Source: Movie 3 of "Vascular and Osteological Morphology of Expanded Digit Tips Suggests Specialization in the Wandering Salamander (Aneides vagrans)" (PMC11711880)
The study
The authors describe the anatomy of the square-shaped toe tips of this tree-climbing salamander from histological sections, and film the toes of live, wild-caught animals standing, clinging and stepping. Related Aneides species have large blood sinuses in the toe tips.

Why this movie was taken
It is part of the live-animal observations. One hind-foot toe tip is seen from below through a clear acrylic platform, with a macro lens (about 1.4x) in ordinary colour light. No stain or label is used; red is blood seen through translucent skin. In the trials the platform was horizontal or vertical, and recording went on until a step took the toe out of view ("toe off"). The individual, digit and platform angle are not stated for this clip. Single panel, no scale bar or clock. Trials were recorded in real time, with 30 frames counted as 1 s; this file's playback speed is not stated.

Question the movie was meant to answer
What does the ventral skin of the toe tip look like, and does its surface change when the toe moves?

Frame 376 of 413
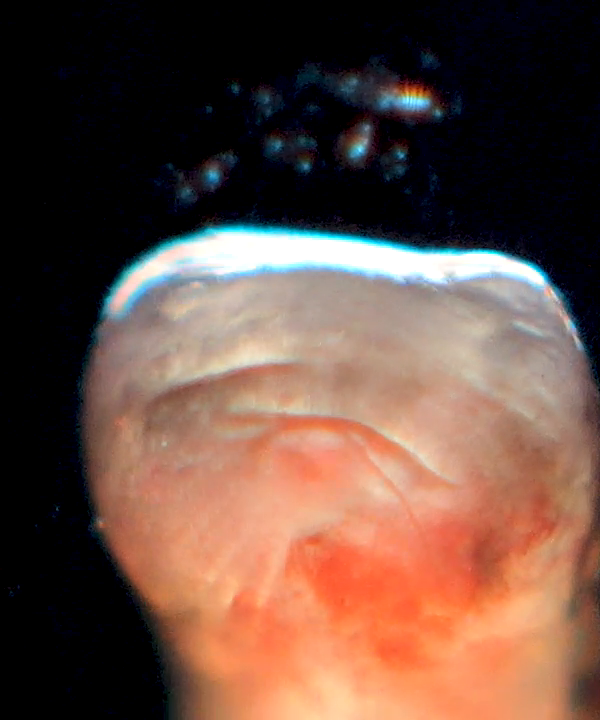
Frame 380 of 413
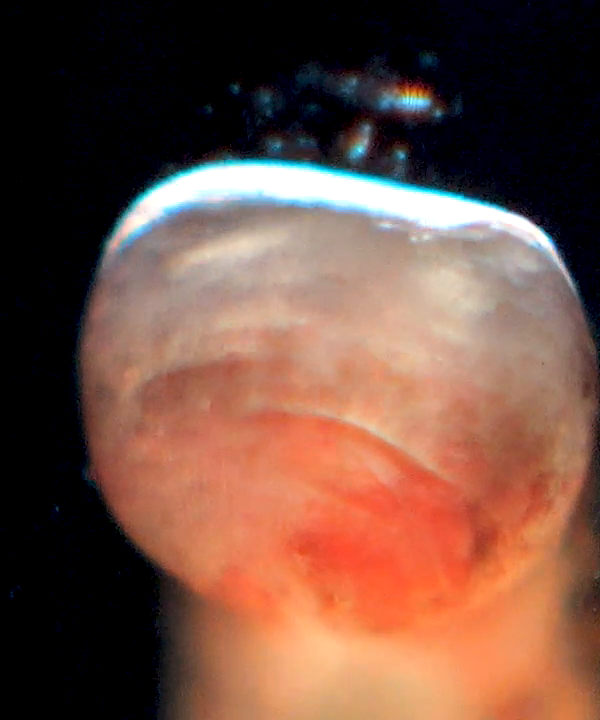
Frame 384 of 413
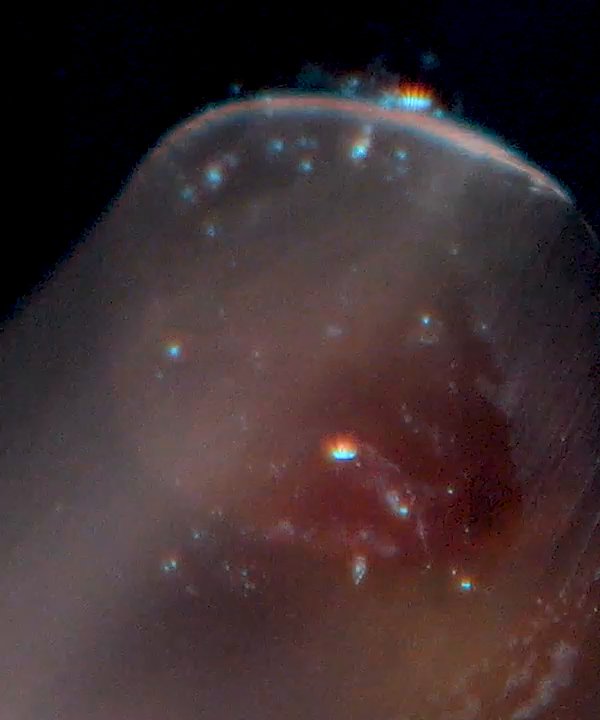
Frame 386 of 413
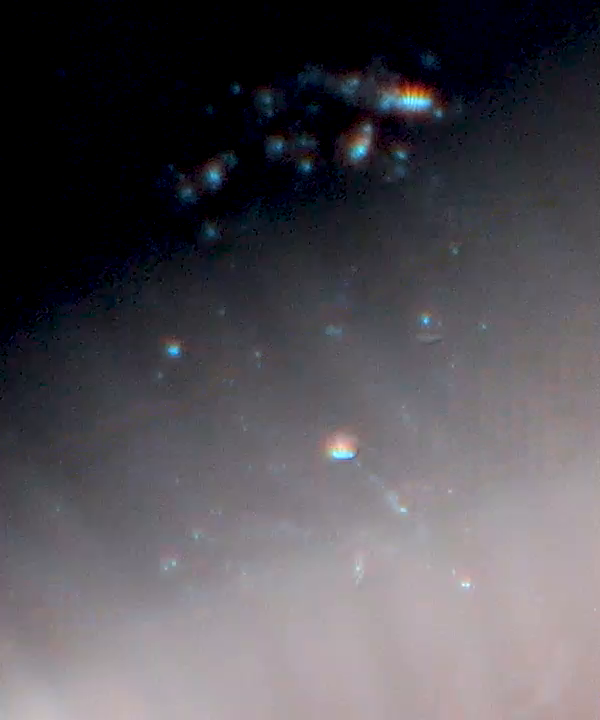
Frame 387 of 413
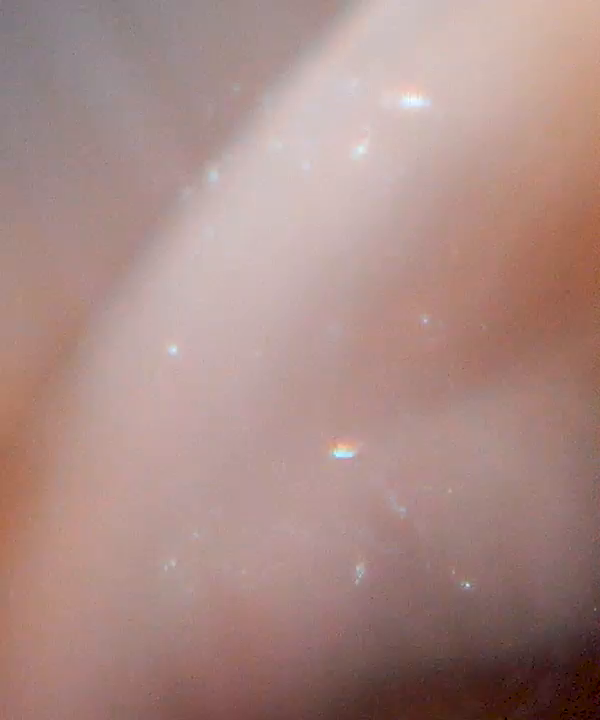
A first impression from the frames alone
Blood floods the blanched toe tip before contact is lost. Frames: at 366 the skin inside the arc and at the midline is still largely pale. By 376-380 red tissue crosses the midline, joins the phalanx blush and reaches the foot-side crease while the tip is still sharp and apparently touching. My notes place entry into the distal pad just before the release at 384. Inference: the refill accompanies unloading and precedes detachment. It could be passive decompression, or swelling could round the pad, shrink its contact area and help peel it. The second option would give the sinuses a role in letting go, not only in gripping or cushioning. The order of refill and release is visible. Cause is not, and tilt could bring redder tissue into view.

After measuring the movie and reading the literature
Salamander toe reddens just before lifting off
In one filmed step, the pale underside of a climbing salamander's toe turned red with blood as the toe rolled and before it let go, which the paper already reports and already suggests may help release.

What cannot be tested comes first: neither load, blood pressure nor true contact area can be read from this lighting, so nothing here shows cause, and one step is one event.

A wandering salamander's toe tip holds a large blood sinus under translucent skin. The first reader saw pale skin turn red just before the toe left the acrylic. That is real in this step. All 10 of 10 skin patches followed by optical flow from frame 366 to 383 ended redder; pale arc skin rose in log2 R/G from about 0.2 to 1.0-1.15. Debris on the platform kept its colour, and frames are continuous up to release at 383-384. Redness summed over the tracked tip rose 2.6-fold while its area fell 15%. Tilt remains a partial explanation, because the crease-to-rim distance grew from 56 to 96 px.

Does the flush come before the toe starts to go? With one rule for colour and movement, the midline and left pad start at 370, the rim and the narrowing at 371, and most other patches at 374-376. They start together. This overturns my first reading that movement leads. Some measurements favour blood first: the phalanx blush creeps up from about frame 354, and narrowing lags redness by 2-3 frames earlier in the clip. A small reversal without release at 339-363 favours passive refilling, but only 4 of 10 patches show it.

Movie 2, the only other one with a step, also reddens as its toe rolls at 665-671, although its whole-tip redness had fallen beforehand and ends below its peak. Movie 1 has no step.

I think passive refilling on unloading and flexion is the likeliest cause (55%), with tilt as the main cause at 20% and swelling that helps peeling at 20%. These are inferences.

The source paper already has this. Figure 5 shows redness highest in the last frame before toe off, the Results say that blood moves in as the foot begins to disengage, and the Discussion proposes that swelling could reduce contact and aid detachment. Every figure and the one supplementary image were opened. A tree-frog review carries a similar hydraulic idea, and refilling after unloading is ordinary physiology. What is left is a frame-by-frame comparison in one step that resolves no lead. The finding is not new.

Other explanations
1. Swelling rounds the pad and helps it peel (reader's second option, and the authors' suggestion): about 20%. For: blood enters before loss of contact, tip becomes rounder, blush creeps up before the roll, and narrowing follows redness by 2-3 frames in 326-366. Against: small reversal without release in 4 of 10 patches; Movie 2's toe leaves below its peak whole-tip redness. No test of cause exists.
2. Tilt or skin thinning is the main cause of the colour: about 20%. For: crease-rim distance up 70% and starting at 370-371, with the redness. Against: summed redness up 2.6-fold, though a more direct view of a deep sinus could raise that too.
3. Exposure, colour or splice artefact: under 2%.
4. Crowding of the same visible blood in the plane alone: under 3%.

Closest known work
PMC11711880 (opened, source) is nearest: the same event and the same detachment idea, with 98 sequences. Left as new here: only a frame-by-frame comparison of colour and movement in one step, which finds no resolved lead. PMC6107968 (opened, tree-frog review): proposes that blood pressure may alter pad curvature and stiffness; no filmed blood change in the passages read. PMC8470683 (opened): skin of the human foot refills after blanching pressure is released; same passive principle, different tissue. PMC13286359 (not opened, search text only): climbing kinematics of other Aneides.

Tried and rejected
My first reading, that movement leads the redness, is withdrawn: it compared rim motion by eye with a strict threshold for colour, and equal thresholds removed the lead. My claim that colour reverses with tip shape is narrowed to 4 of 10 patches. Local sharpness as a contact measure: it followed skin texture and video compression. Red-pixel fraction in a fixed band below the rim: non-monotonic at 378-383 and mixes different skin. A first Movie 2 tracking run gave no output and was replaced by a check. Searches found no other filmed blood flow at release, in openly licensed papers only.

